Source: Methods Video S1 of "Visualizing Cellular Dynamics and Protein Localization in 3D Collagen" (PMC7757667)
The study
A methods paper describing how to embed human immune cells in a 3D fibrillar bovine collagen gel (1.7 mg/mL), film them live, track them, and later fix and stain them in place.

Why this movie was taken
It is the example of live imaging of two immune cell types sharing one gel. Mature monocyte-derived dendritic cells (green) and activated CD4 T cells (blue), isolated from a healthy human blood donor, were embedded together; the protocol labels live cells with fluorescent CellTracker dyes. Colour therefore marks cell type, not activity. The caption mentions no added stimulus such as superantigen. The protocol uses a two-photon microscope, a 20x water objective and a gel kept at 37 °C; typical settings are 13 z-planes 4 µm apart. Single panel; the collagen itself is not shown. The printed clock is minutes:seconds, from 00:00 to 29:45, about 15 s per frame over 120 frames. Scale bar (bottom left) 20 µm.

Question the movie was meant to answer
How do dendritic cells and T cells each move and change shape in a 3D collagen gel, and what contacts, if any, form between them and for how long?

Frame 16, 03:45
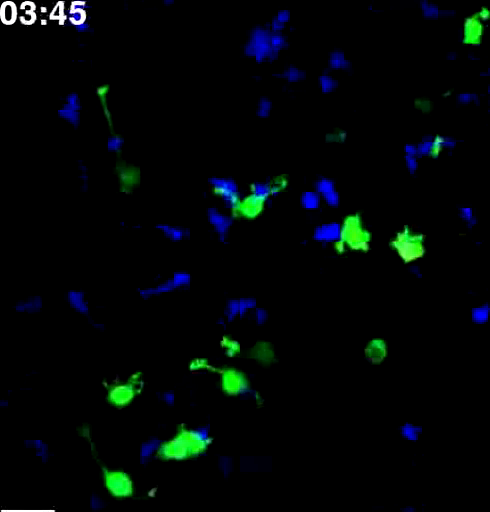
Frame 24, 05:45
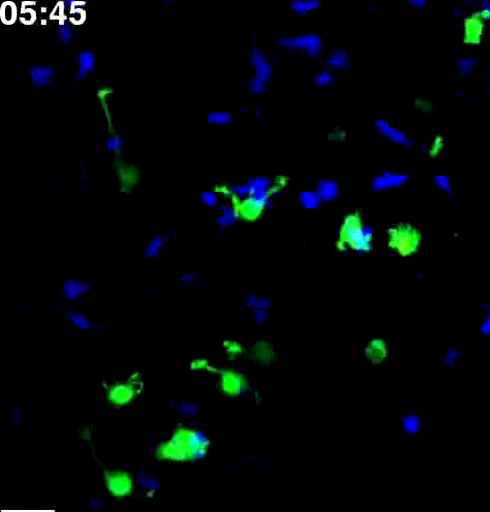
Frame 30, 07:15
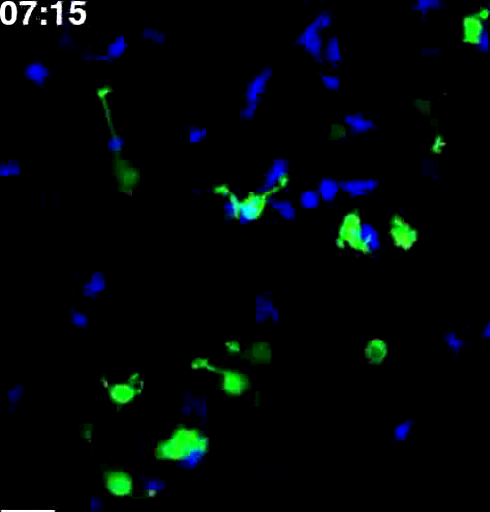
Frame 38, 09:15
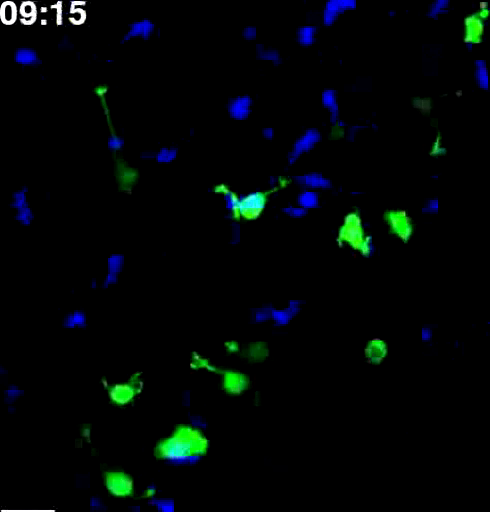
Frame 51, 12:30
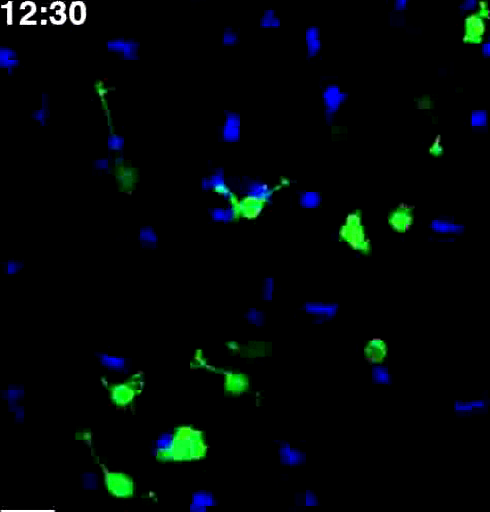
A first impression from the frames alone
A T-cell contact travels half way round a dendritic cell and may last about 19 minutes, longer than the notes state. Seen: T-cell signal is at the right end by about 03:15, on the underside by 07:15, over the lower-left body at 09:15-11:00 and on the left edge by 11:45. The notes end it near 14:30, but a dim patch of T-cell signal stays on the left edge in later frames until about 22:00. Inference: one T cell may circle slowly and then park. If so, this contact is longer than that of the long-followed T cell and closer to an arrest. Known from other work: sustained contacts usually suggest strong adhesion or antigen signalling, but none was added here.

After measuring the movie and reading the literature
T cell crawls halfway around dendritic cell
In a collagen gel, one T cell (1 cell, 1 movie) crawls about halfway round a nearly stationary dendritic cell over some 10 minutes and still appears to touch it 12 minutes after arriving; a faint T-cell-coloured signal stays on that side to about 22 minutes on the clock, but it cannot be shown to be the same cell.

What cannot be tested comes first: whether one T cell stays on this dendritic cell to 22:00 needs raw z-planes, and none are available. There is one movie and one followed T cell.

The first half of the claim holds. A T cell arrives from above at the upper-right shoulder of a nearly still dendritic cell at about 02:30-03:00, reaches the lower right by 06:30-08:15, overlies the lower left at 10:00-11:00, and is a bright cell on the left edge by 11:45-13:00. The angle-time plot is one continuous sweep, 211 degrees in 10 minutes. A different T cell that touches the left side early walks away. Of eight dendritic cells, five had T-cell events and two had a slow sweep this large; the second was not followed as a single cell.

The paper gives an independent check. Figure 8A is this same field, flipped; nine landmarks register within about 5 figure pixels. The authors' tracks in Figure 8B include one that arches round this cell and hooks at its left. Figure 8A, at 15:00, shows a T cell at the left lobe. Apparent contact therefore lasted at least 12 minutes, past the 14:30 end in the notes.

The second half is open. The edge signal fades from 13:15, freezes into blocks, and no object remains at frames 73-78. The authors' drawn track also seems to stop near my 13:00 position. Yet a control within the same cell, run for this revision, shows that the left rim stays bluer than the right to about 22:45 (0.38-0.45 against 0.10-0.13 at frames 73-92; equal before contact), and that it rises at the video refresh, which residue would not do. A deeper T cell, a second T cell, or spill-over from a blurring cell edge remain possible. I put the same cell at 22:00 at 0.3. Some control positions in checks were wrong and are withdrawn.

Seen: motion round the outline, and a T cell at the lobe at 15:00. Untested: membrane contact, adhesion mode, antigen signalling, and any cause. Little depends on the end time. The paper's own contacts without superantigen include values near 10, 22 and 30 minutes, so either length is within its range. Moving while attached and antigen-free scanning are known. The nearest result is the source's own plot; what is left is a description of one event. Absolute speeds are uncertain, because the two 20 um bars differ 1.48-fold for one field.

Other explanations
Late signal, 18:00-22:45 (probabilities sum to about 1): 
(1) Same T cell, deeper or under the DC, 0.3. For: same side, one-sided excess that survives the frame-73 refresh. Against: no outline, no pixels bluer than green at frames 81-91, brightness falls before it rises again. 
(2) Dye spill-over, or blurring or shape change of the DC's left side, 0.35. For: the DC body carries blue before any contact (0.19-0.21), its left edge blurs, and a small left-right gap remains to the end (0.16 v 0.08). Against: left exceeds right three- to fourfold at frames 73-92, and they were equal before contact. 
(3) A second T cell at another depth, 0.2. Not excluded. 
(4) Compression residue, 0.15. For: frozen blocks, flat square. Against: the rim excess rises at the refresh. 
The outside square at frames 73-77 is very likely a coding block.

Crawl: 
(5) Two T cells handing over, 0.05. Against: overlapping sweep, one authors' track. 
(6) Passing at another depth without touching, 0.1. Against: the path bends round the outline through 211 deg.

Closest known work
Nearest: PMC7757667 (source, opened): same recording; plots this track and the contact-duration spread, does not describe the crawl. What is left as new is only a verbal description and timing of one plotted event. 
PMC5775504 (opened): long T-cell interactions without a stable synapse, crawling on cell-sized spots and, it notes, in published T-DC images. Same: contact while moving. Differs: CD8 cells, 2D anti-CD3 spots, hours. 
PMC3530030 (opened): review; most contacts without cognate antigen 3-5 min in mouse lymph node. Differs: this one is longer, in human activated cells in collagen. 
PMC4629691 (opened): review of T cells scanning DC surfaces, mostly under a few min. 
PMC2276041 (opened): T-cell migration in collagen; cites Gunzer et al. 2000 (dynamic, short-lived, sequential T-DC contacts in matrix; title). Gunzer 2000 and Koh et al. 2020 were not found in the searches and not opened. 
PMC6743022, PMC6440485: listing only.

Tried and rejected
Following one object to 22:00 by threshold: fails after frame 72. Calling the whole late patch residue: rejected for 15:00 (Fig 8A) and made less likely after 18:00 by a check. A check's automatic linking jumped to another T cell after frame 60, and its 4.1 um/min is not used. Rim ratios of a check and other-DC controls of a check: withdrawn for misplaced positions. Reading the event as arrest at 03:00-13:00: rejected, the cell kept moving. Scripts in checks failed.

